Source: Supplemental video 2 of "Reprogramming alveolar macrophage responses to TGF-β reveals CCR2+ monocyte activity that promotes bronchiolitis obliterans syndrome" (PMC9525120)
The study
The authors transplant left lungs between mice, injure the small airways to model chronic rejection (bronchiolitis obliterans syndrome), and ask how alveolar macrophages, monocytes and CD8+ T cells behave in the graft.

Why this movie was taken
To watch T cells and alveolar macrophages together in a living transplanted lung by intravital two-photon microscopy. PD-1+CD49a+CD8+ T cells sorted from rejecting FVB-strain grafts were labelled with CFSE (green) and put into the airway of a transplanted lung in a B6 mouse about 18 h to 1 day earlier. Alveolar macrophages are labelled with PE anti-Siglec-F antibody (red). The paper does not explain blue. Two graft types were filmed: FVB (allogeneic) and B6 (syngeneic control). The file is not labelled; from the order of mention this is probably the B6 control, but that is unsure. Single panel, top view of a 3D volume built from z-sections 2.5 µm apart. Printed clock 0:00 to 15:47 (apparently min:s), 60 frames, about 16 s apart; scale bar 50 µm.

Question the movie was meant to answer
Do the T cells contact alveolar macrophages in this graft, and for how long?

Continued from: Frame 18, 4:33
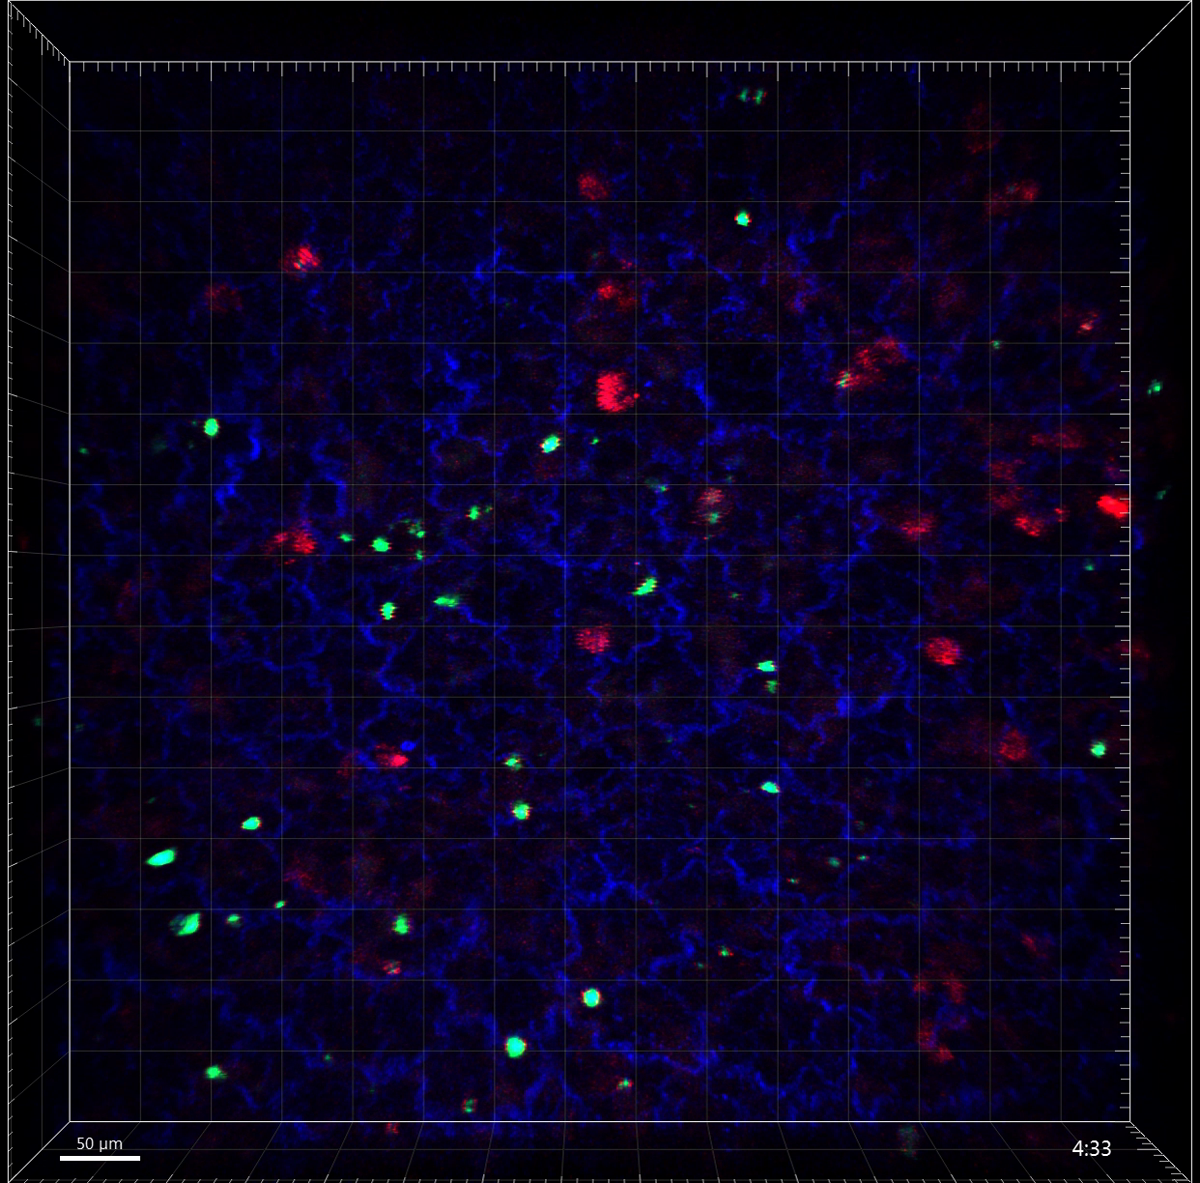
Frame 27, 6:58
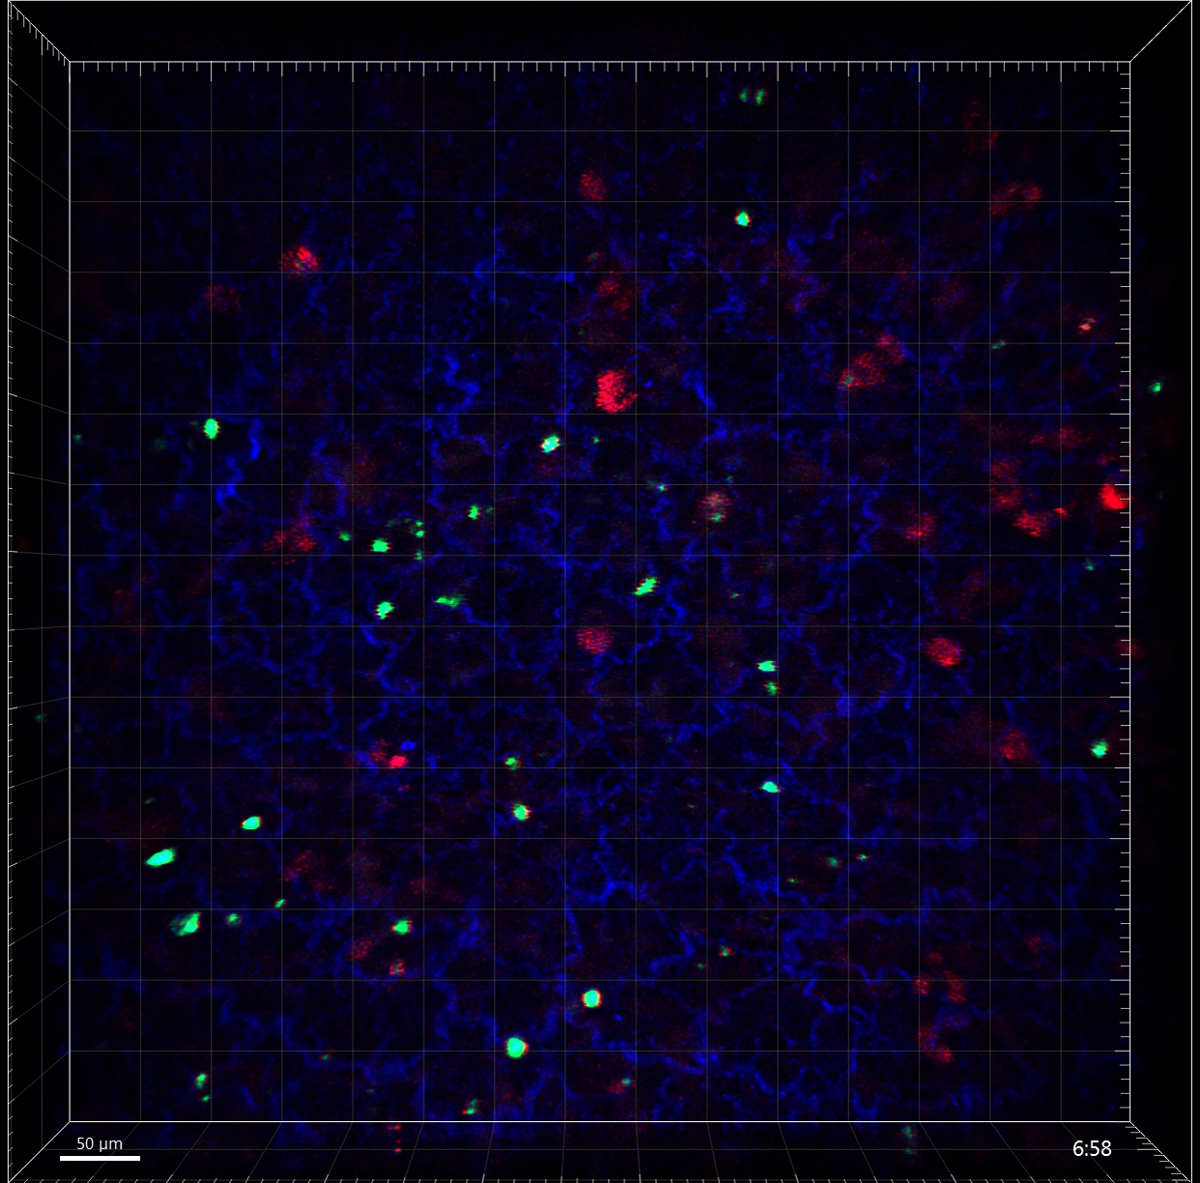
Most T cells remain anchored nearly 7 min into the movie, when steady crawling at 5-10 µm/min would have carried them about 35-70 µm.

The farthest lower-left T cell, probably the one that jumped earlier, moves again. It shifts about 8 µm between 4:49 and 5:21 while the two bright T cells to its right hold still, then largely stays put. Its CFSE signal now has a main body with a smaller spot just below, which could be a trailing part, a stretched cell partly out of depth, or a second cell. Move-and-pause behaviour with shape change makes active crawling more plausible than before, but passive displacement in airspace fluid remains possible. No macrophage lies clearly against it.

The candidate pair right of centre has now been seen together over 6 min 58 s, and a dimmer CFSE speck remains on the upper-right macrophage. With isolated T cells still equally stationary, these long associations do not by themselves show recognition.

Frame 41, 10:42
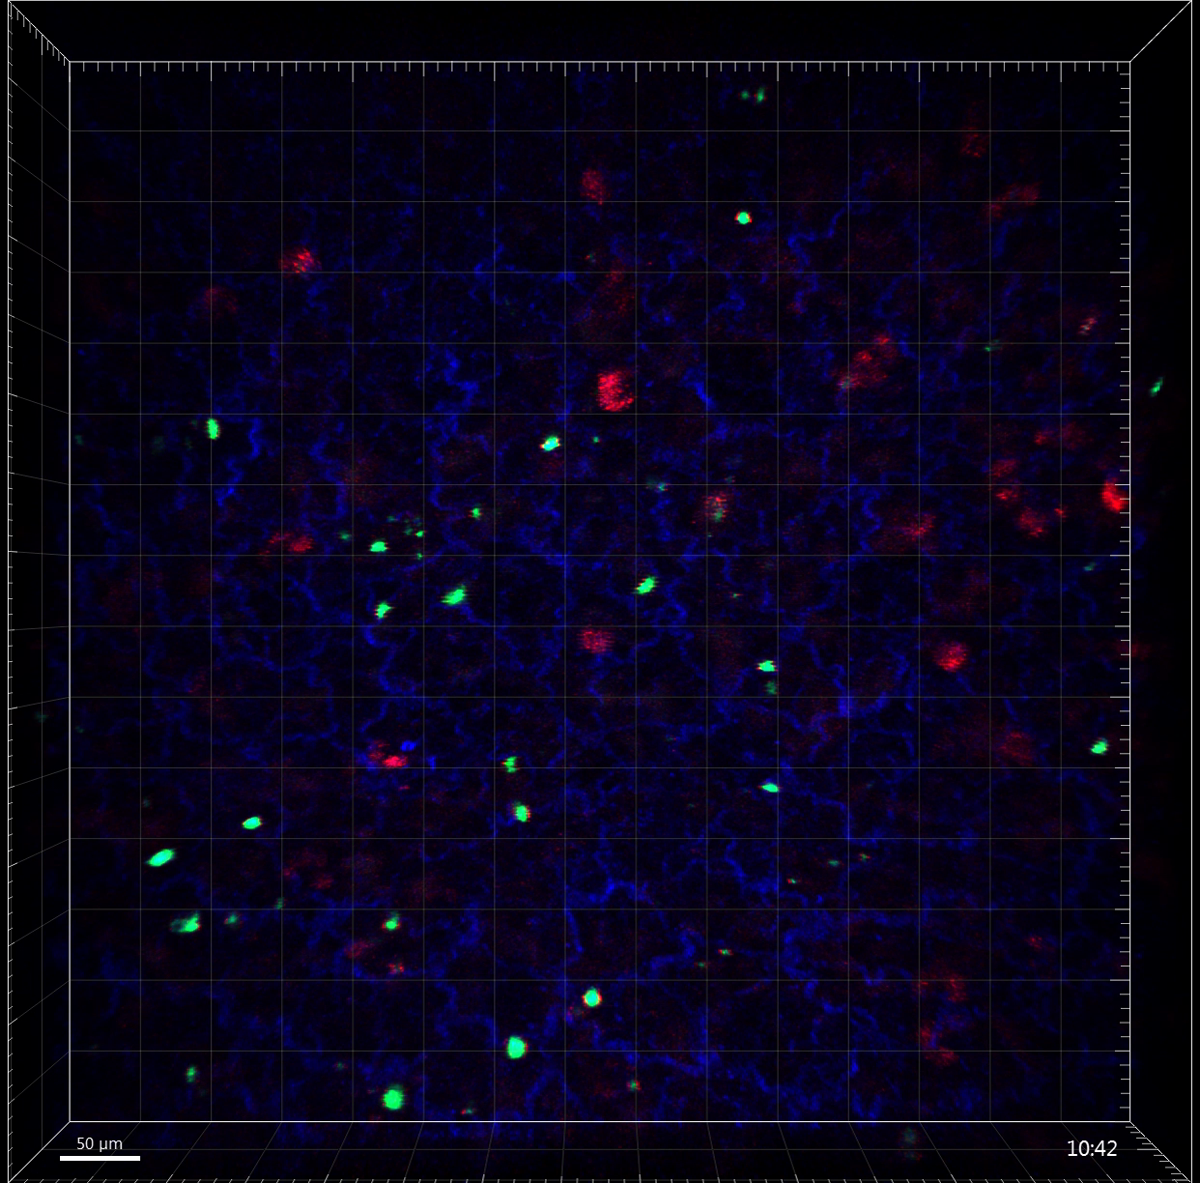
The macrophages change shape and place while most T cells stay anchored. The bright macrophage at the right edge stretches from a compact body about 16 µm tall into a two-lobed one of about 22 µm by 8:34, then draws back to about 17 µm by 10:42. It is probably extending and retracting a process, although a neighbour rising into depth could supply the second lobe. Another macrophage on the right edges about 6 µm, or 1-2 µm/min, a little above the 0.5-1 µm/min reported for alveolar macrophages crawling in mouse lung [PMC12594175].

A bright, round CFSE-labelled cell appears near the lower edge at 10:10 and then stays put. Only a faint CFSE patch about 13 µm away preceded it, from about 8:50, and that patch is gone once the cell is there. Entry into the imaged depth or delivery by airspace fluid fits so sudden an arrival better than crawling, and only small Siglec-F fragments lie nearby.

Two other T cells, the far lower-left one and the one near two dim macrophages, shift about 7 µm in the same direction. Most of this comes between 7:30 and 8:50 while nearby septal fibres hold still, so they may be crawling or may be nudged together. A thin T cell left of centre becomes compact and brighter, probably by rounding up or coming into depth. The candidate pair still overlaps, now spanning 10 min 42 s, and the upper-right speck persists. Isolated T cells are just as stable, so recognition remains unproven.

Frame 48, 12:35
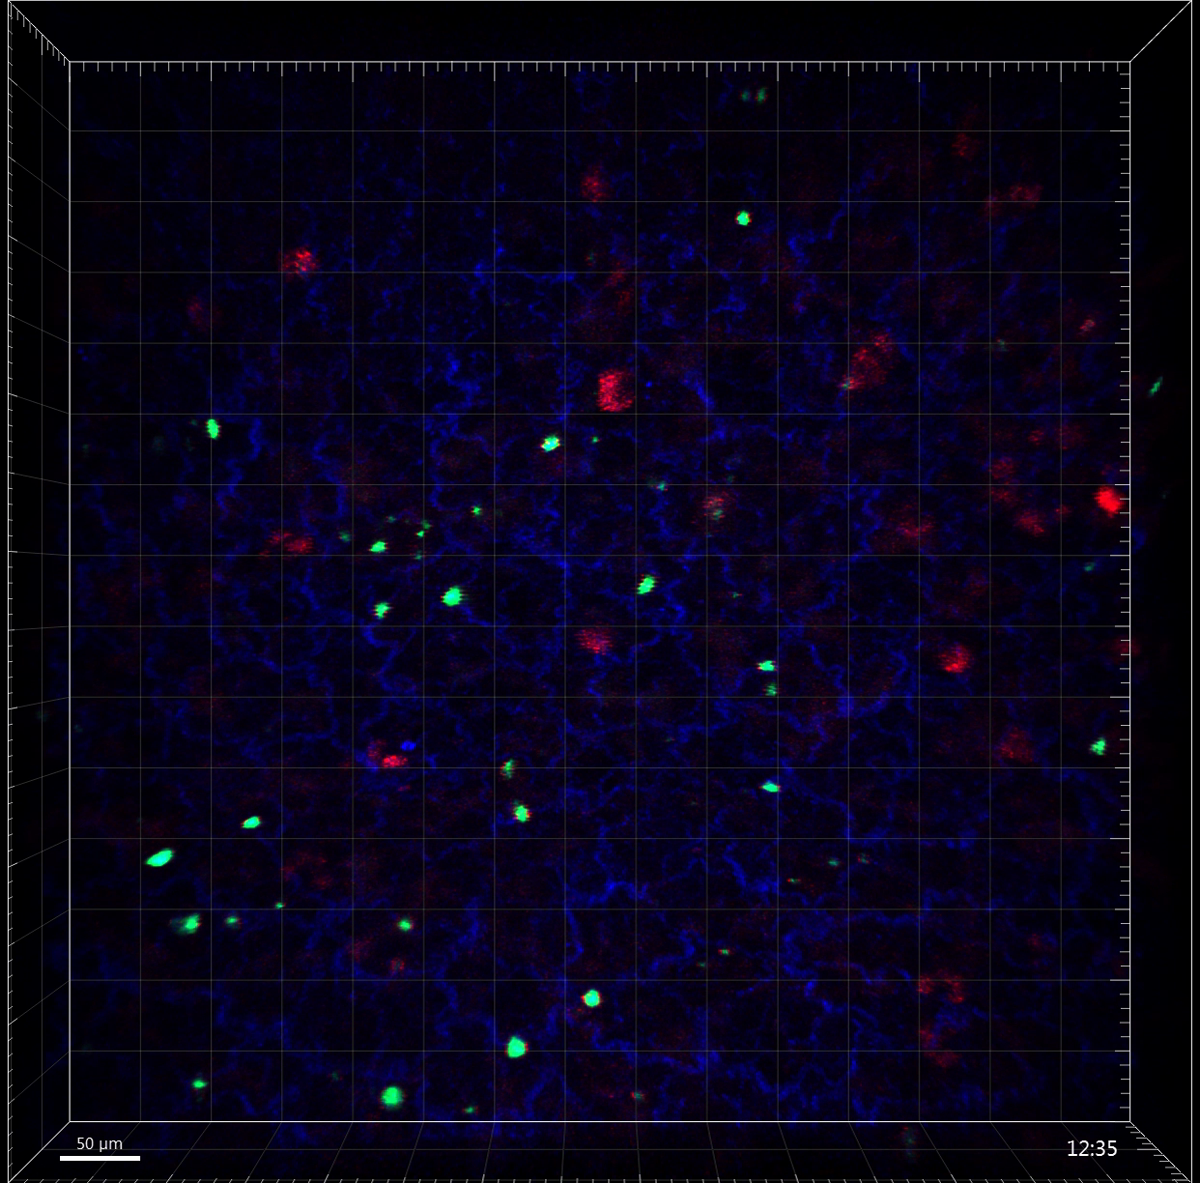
Several loosely attached cells shift together and then settle, while most T cells remain held in place. Between 10:58 and 11:46, the far lower-left T cell and the one near two dim macrophages each move about 8 µm, undoing their earlier shift and returning close to where they lay at 6:58. At the same time, a dim macrophage at the upper left moves about 12 µm as an intact round body in under a minute, far faster than the 0.5-1 µm/min reported for crawling alveolar macrophages [PMC12594175]. Septal fibres beside these cells move no more than about 2 µm, and bright T cells nearby hold still. The shared timing and the reversal favour a passive push from airspace fluid or pressure over independent crawling, although no flow is visible. Neither T cell step brings a cell clearly against a macrophage.

The bright macrophage at the right edge shifts about 3 µm as it becomes more compact, which is probably its own change of shape.

The candidate pair still overlaps, now spanning 12 min 35 s, and the upper-right speck remains. The pair's CFSE signal has fallen to about two fifths of its starting level, whereas bright free T cells keep two thirds or more. A T cell sinking deeper or engulfed labelled material being broken down are therefore alternatives to live contact.

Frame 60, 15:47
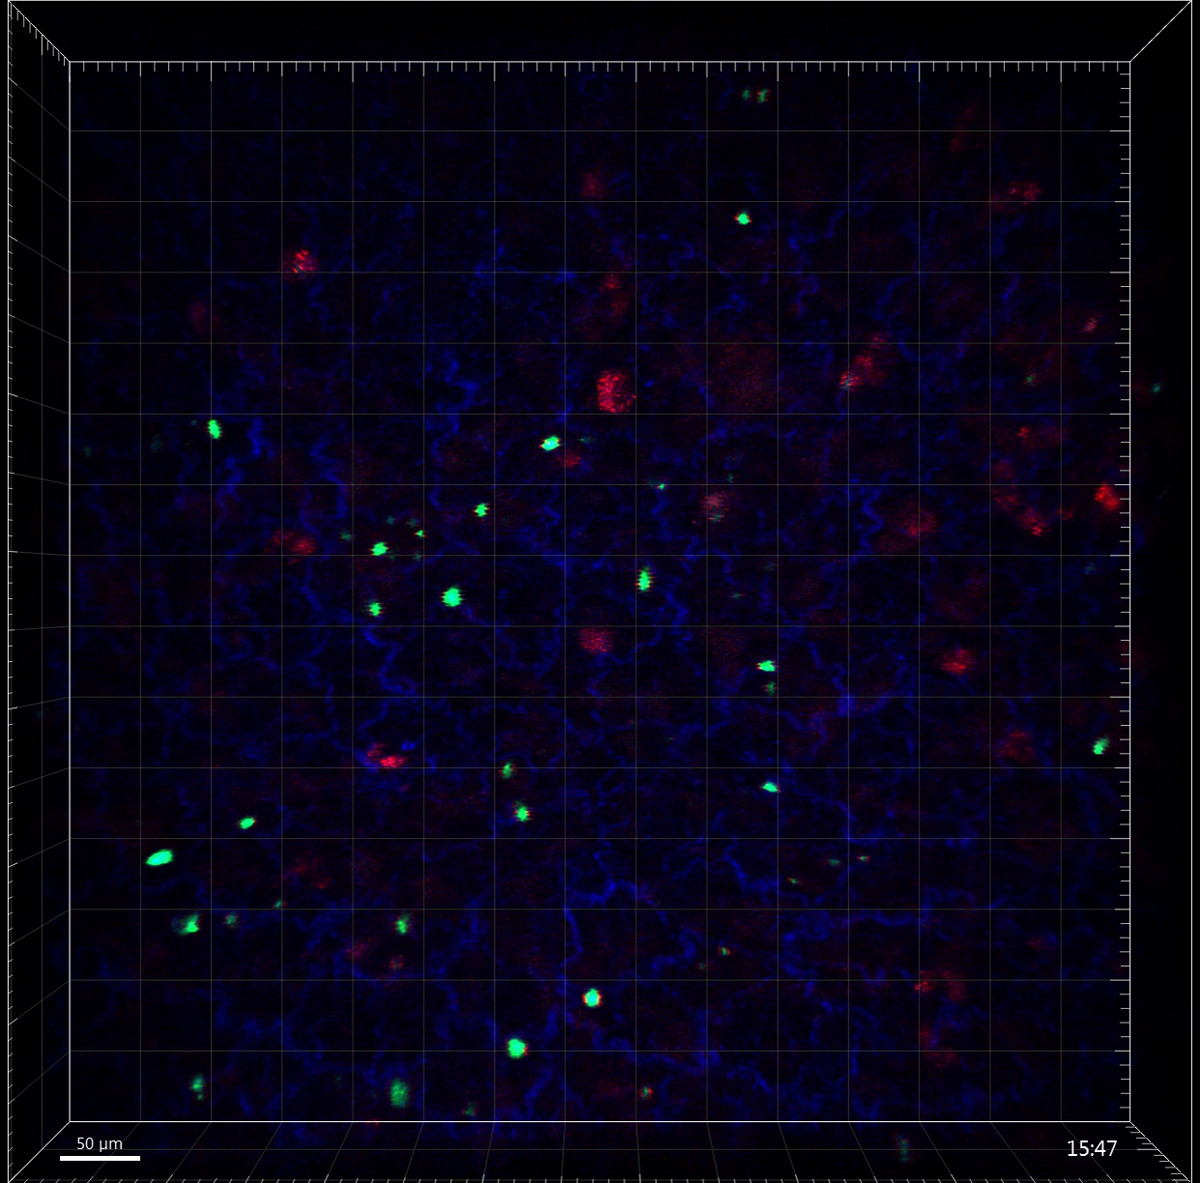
A macrophage slides past a T cell without visibly engaging it, while the T cell population stays largely anchored. A faint Siglec-F body has lain just below the bright, stationary T cell above centre since the first frame. By about 13:07 it gathers into a clearer spot, and it shifts about 6 µm sideways by 15:47. Its centre stays about 14-16 µm from the T cell's, with a gap of a few micrometres between their outlines, so this is a long-standing near neighbour changing place, shape or depth rather than a new contact. The T cell does not visibly respond.

Anchored T cells still adjust: one near the centre changes from slanted to upright without travelling, consistent with reshaping at a fixed attachment. One left of centre creeps about 5 µm, and the late arrival near the lower edge shifts a similar distance and dims.

The original pair spans the full 15 min 47 s and the upper-right speck persists, though the pair's CFSE signal is down to about a third of its starting level while bright free T cells keep roughly 60-80%. Long apparent contacts therefore occur in this graft, but isolated T cells remain just as still, so duration alone cannot establish recognition or identify the graft type.

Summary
Transferred CD8+ T cells lodge in the graft, where resident alveolar macrophages could meet them and present antigen. From 0:00 to 15:47, most bright CFSE-labelled cells (15 of 19) ended within 4 µm of their starting points, far short of the 79-158 µm path of steady 5-10 µm/min crawling. Slow CD8+ T cells are not unusual in airways: in influenza-infected mouse trachea, averages fall near 2 µm/min at some stages, with many cells arrested at others [PMC5028057]. Adhesion or confinement in airspaces could hold them; CD49a alone is a doubtful brake, since lung T cells carrying it have been described as highly motile [PMC8462271].

A few moved. The far lower-left T cell apparently jumped about 22 µm between 3:13 and 3:29, too fast for ordinary crawling, then moved in steps. A T cell near two dim macrophages crept about 7 µm by 3:13, and a dim cell in the lower centre crept about 9 µm over the movie. The two lower-left cells shifted together around 7:30-8:50 and back at 10:58-11:46, when an upper-left macrophage also moved about 12 µm. Septal fibres barely moved, so airspace fluid or pressure probably pushed loosely attached cells. A round cell appeared near the lower edge at 10:10. The field dims gradually from the start, probably through bleaching, with focus loss possible.

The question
Partly answered. A few T cells appear to contact macrophages; most bright ones do not. The CFSE signal right of centre overlaps its macrophage from 0:00 to 15:47, and the upper-right speck persists equally long. Both are minimum durations, because neither beginning nor end was recorded. A T cell above centre has a faint macrophage just below it throughout; this body becomes clearer after about 13:07 and slides sideways, but a gap of a few micrometres remains, so it is not a clear contact.

The collapsed depth cannot prove membrane contact, and the first two CFSE signals may be engulfed material. Free T cells are equally still, so duration does not demonstrate recognition. In the study's other movie, whose frames do not name its graft, T cells are just as still (26 of 28 followed cells within 3 µm) and several overlap macrophages. Stillness therefore does not separate the two grafts, and this movie cannot show allogeneic specificity or settle its own graft type.

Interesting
1. In the long-lived pair right of centre, the T cell slides about 8 µm by 10:42 while its macrophage shifts about 5 µm the same way, and the pair's CFSE falls to about a third while bright free T cells keep roughly 60-80%. This suggests a loose attachment, a T cell sinking in depth, or uptake and breakdown of labelled material (moderate confidence in the movement and dimming, low on which cause). Rotatable z-stacks with membrane and viability dyes would distinguish these.

2. A small body near the lower edge, carrying both CFSE and Siglec-F channel signal, moves about 14 µm between 4:33 and 15:47, nearly all after about 9:20. It could be a macrophage fragment carrying T-cell debris, a T cell bearing macrophage membrane, or spectral bleed-through (low confidence). Single-label controls and sorting of double-positive cells would test this.

3. The right-edge macrophage stretches from about 16 to 22 µm, becoming two-lobed by 8:34, then draws together again by 10:42. It may be extending and retracting a process while crawling (moderate for shape change, low for mechanism), though a neighbour entering the imaged depth could contribute. A cytoplasmic macrophage reporter, faster z-stacks and actin inhibition would help.

